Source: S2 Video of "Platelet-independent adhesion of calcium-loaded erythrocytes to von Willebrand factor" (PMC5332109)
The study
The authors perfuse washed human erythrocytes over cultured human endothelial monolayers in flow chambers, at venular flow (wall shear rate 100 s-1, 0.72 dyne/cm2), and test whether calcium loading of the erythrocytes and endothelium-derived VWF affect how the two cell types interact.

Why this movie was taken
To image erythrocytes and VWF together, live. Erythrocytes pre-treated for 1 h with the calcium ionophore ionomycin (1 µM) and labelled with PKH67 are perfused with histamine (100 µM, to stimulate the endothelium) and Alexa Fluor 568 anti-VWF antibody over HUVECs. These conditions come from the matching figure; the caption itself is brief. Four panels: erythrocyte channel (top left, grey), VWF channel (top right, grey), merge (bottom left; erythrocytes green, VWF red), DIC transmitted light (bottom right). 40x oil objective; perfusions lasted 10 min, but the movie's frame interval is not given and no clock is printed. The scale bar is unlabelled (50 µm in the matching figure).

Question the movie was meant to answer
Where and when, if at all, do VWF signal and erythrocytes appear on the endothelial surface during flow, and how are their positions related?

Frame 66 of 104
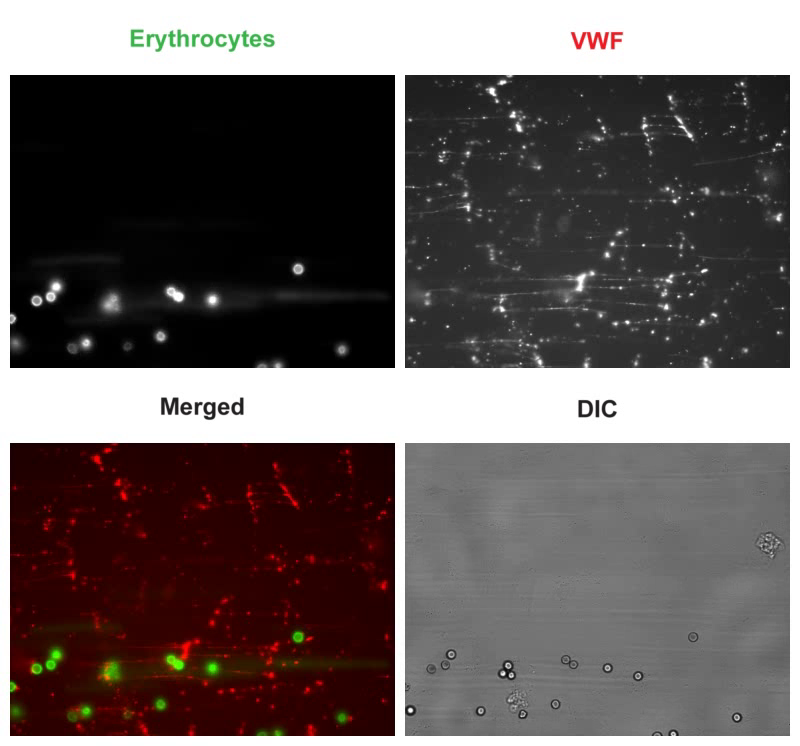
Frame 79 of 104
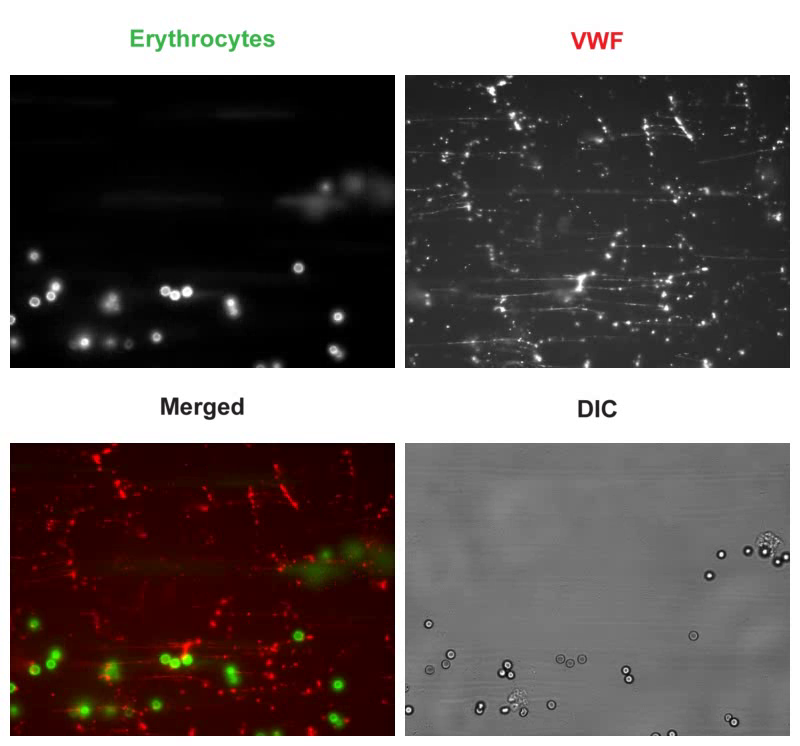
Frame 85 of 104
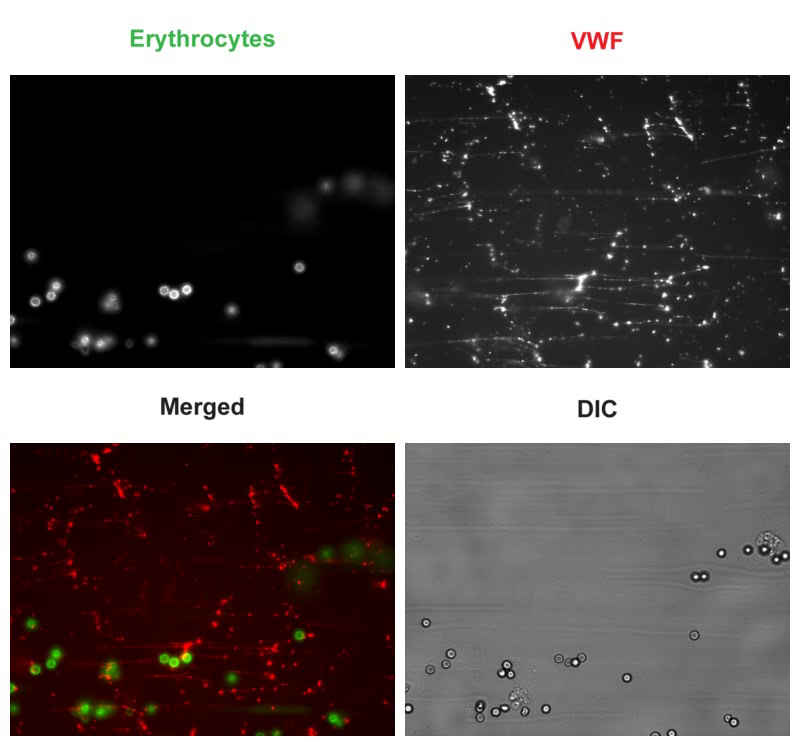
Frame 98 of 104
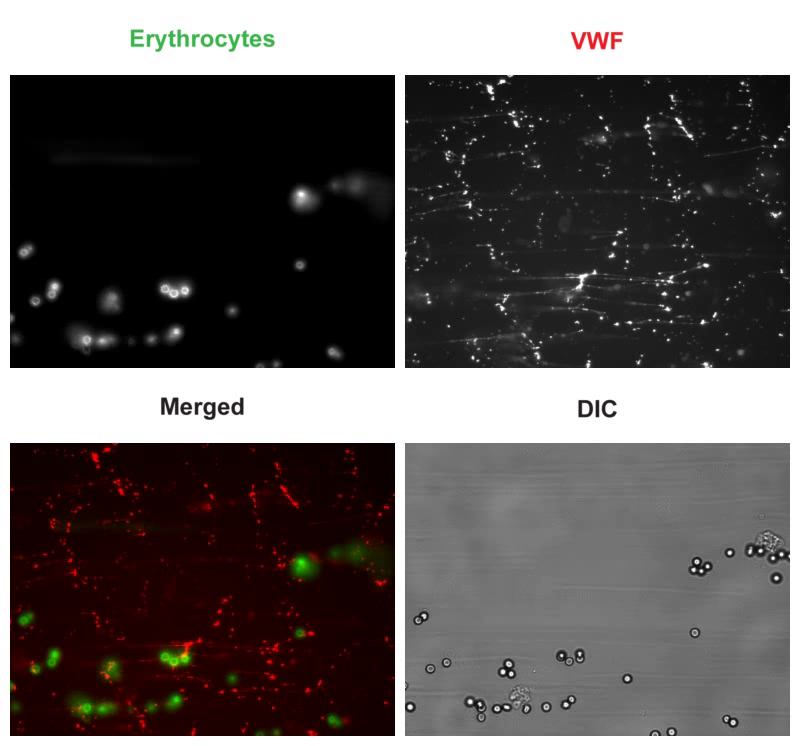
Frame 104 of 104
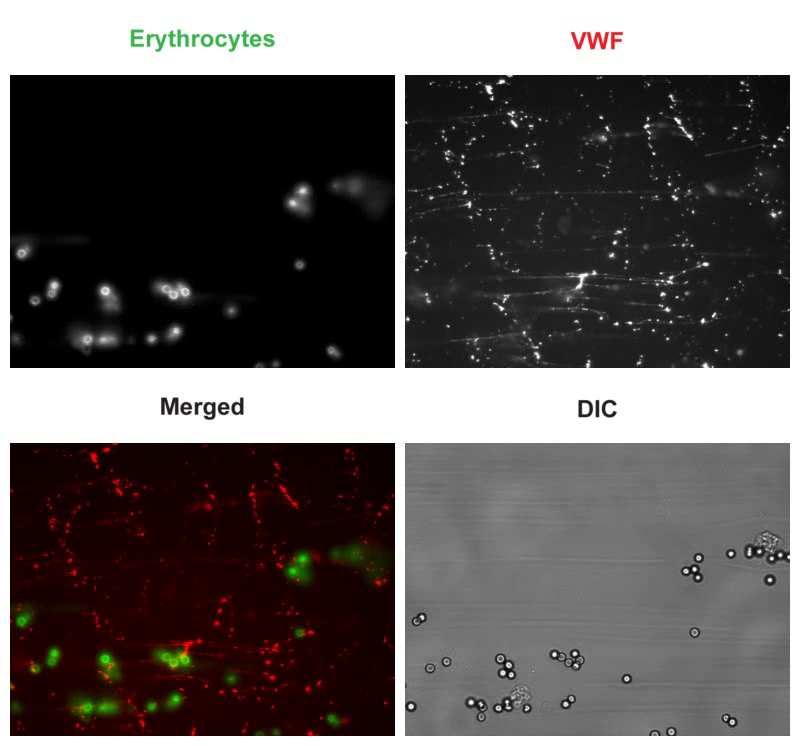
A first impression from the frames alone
Erythrocyte group held above the monolayer about 40 µm downstream of a dying cell, possibly on a suspended strand. Seen: erythrocytes sit on and around the dying cell, and a separate group builds roughly 40 µm downstream (estimated from the scale bar, assuming 50 µm). Its PKH67 is a diffuse blur at frames 79-92, while cells elsewhere in the field stay sharp. It then resolves into three or four cells by frames 98-104. The members pivot and regroup but mostly stay. The notes explain out-of-focus cells as raised by the dying body, but that cannot directly lift a group two or three cell lengths away. Inference: the cells may hang on a flexible strand trailing from the dying cell or a neighbouring cell, such as VWF, extruded chromatin or a membrane tether, and settle toward the surface as drag or added cells pull on it. A locally thick or lifted endothelial cell is the simpler alternative. I have not seen a strand itself.

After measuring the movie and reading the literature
Red cells on a possibly raised, moving strand
In one spot beside a dying endothelial cell, red blood cells caught from the flow are out of focus, and neighbours in a row sway in step as if joined by a flexible strand, but the strand's identity, and whether it also holds the clump first noticed, are untested.

What is untested comes first. Nobody took a z-stack, stopped the flow, stained DNA or added ADAMTS13 to this group, so its height and its tether are inferred. The test that would link the group to its neighbours came out weak. This is one group beside one dying cell.

Calcium-loaded erythrocytes sticking to histamine-released VWF strings is the source paper's own result. The first reader saw one group, about 40 µm downstream of a dying cell, that looked raised, and guessed at an unseen strand.

The group is real. It grows from one cell at frame 79 to four by frame 90. It is blurred where low cells are sharp, while surface VWF spots stay the same size. It does not simply settle into focus: new cells join and the clump rotates. Single erythrocytes also lie between it and the dying cell, one of them nearly sharp.

Two findings favour a strand near the chain. A VWF string is visible there before the erythrocytes, out of focus, starting below the dying cell; beside the chain it blurs further as the group grows, while its downstream part sharpens. And separate chain cells move in step: 9 of 10 pairs among five cells exceed a time-shifted null. Two of those only just do, and one pair fails. The cleanest pair, 14 µm apart, gives rho 0.71 against a null maximum of 0.27.

Against this, coupling falls with distance, which a local flow disturbance would also give, and only four mobile control pairs exist, one reaching 0.58. The visible string runs a few µm beside the cells and its beads do not jitter with them; since positions of the same cell in two channels hardly agree either, that test cannot decide. A blurred but still triplet elsewhere shows that blur alone does not mean a strand.

In S1, 12 of 56 same-line pairs co-move against 0 of 25 cross-flow pairs, so most do not. Erythrocytes are not enriched downstream of debris there, so the dying cell may be incidental.

The paper's pictures already suggest raised strings: Fig 6C shows sharp strings over blurred VWF patches, and Figs 3C and 4A show similar rows and clumps. VWF strands lifting off the wall are known (PMC4522708). What remains is modest: co-motion of separate erythrocytes in one chain, most simply explained by a flexible strand, probably VWF.

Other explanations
1. Locally raised endothelial cell (20-25%). For: no z-stack; a triplet near the lower dying cell is blurred (6.5-7 px) yet nearly still (0.16-0.29 px/frame), so blur does not prove a strand. Against: mobility and rearrangement of the group; co-motion of the spaced pair 344-319.
2. Shared local flow, for example the wake of the dying cell (20%). For: coupling decays along the chain. Against: 344-319 keeps 0.71 across early and late halves. The control is thin: only 4 mobile non-chain pairs at 15-60 px exist, rho 0.58, 0.35, -0.15, -0.29; the highest is a close pair near the lower dying cell.
3. Chromatin or membrane strand from the dying cell (10-15%). For: dying cell upstream, string slightly off the chain. Against: no downstream excess at debris in S1. No stain, so untestable here.
4. Contact between cells. True within the group and for 370-378; it cannot explain 344-319 directly.
5. Focus drift, display or compression (under 5% for the blur). Background and brightness vary, but surface puncta do not blur.

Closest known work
Nearest: PMC4522708 (opened by passages): endothelial VWF strands lift off the wall in engineered microvessels and bind platelets and erythrocytes; they stay near the wall in large vessels. Same: raised VWF holding blood cells. Differs: curved small vessels, erythrocytes mainly through platelets.
PMC5332109 (source, opened): same cells on the same VWF strings on a flat monolayer; pictures suggest raised strings.
PMC6053440 (opened by passages): stressed erythrocytes bind HUVEC VWF strings singly or in clusters; no height or coupling in the passages read.
PMC11091309 (abstract only): VWF might be released as ultralong strings into bulk flow.
Left as new: step-by-step co-motion of separate erythrocytes in one chain, from one movie.

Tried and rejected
Hop direction: 10 left, 9 right. DIC bright centre as height: rises 117 to 213 in a lone cell that stays sharp. VWF blob vs chain jitter: none, but its positive control fails too. Dying-body tracking: registration jumps once erythrocytes overlap it. Group-to-chain coupling: weak. Debris enrichment downstream in S1: none. My earlier statement that the five most correlated mid-range pairs in the field are all chain pairs is withdrawn as independent evidence: those pairs share cells, two touch, and one listed track at (351,107) is a false detection between two halos (centre 117 against 197-231).

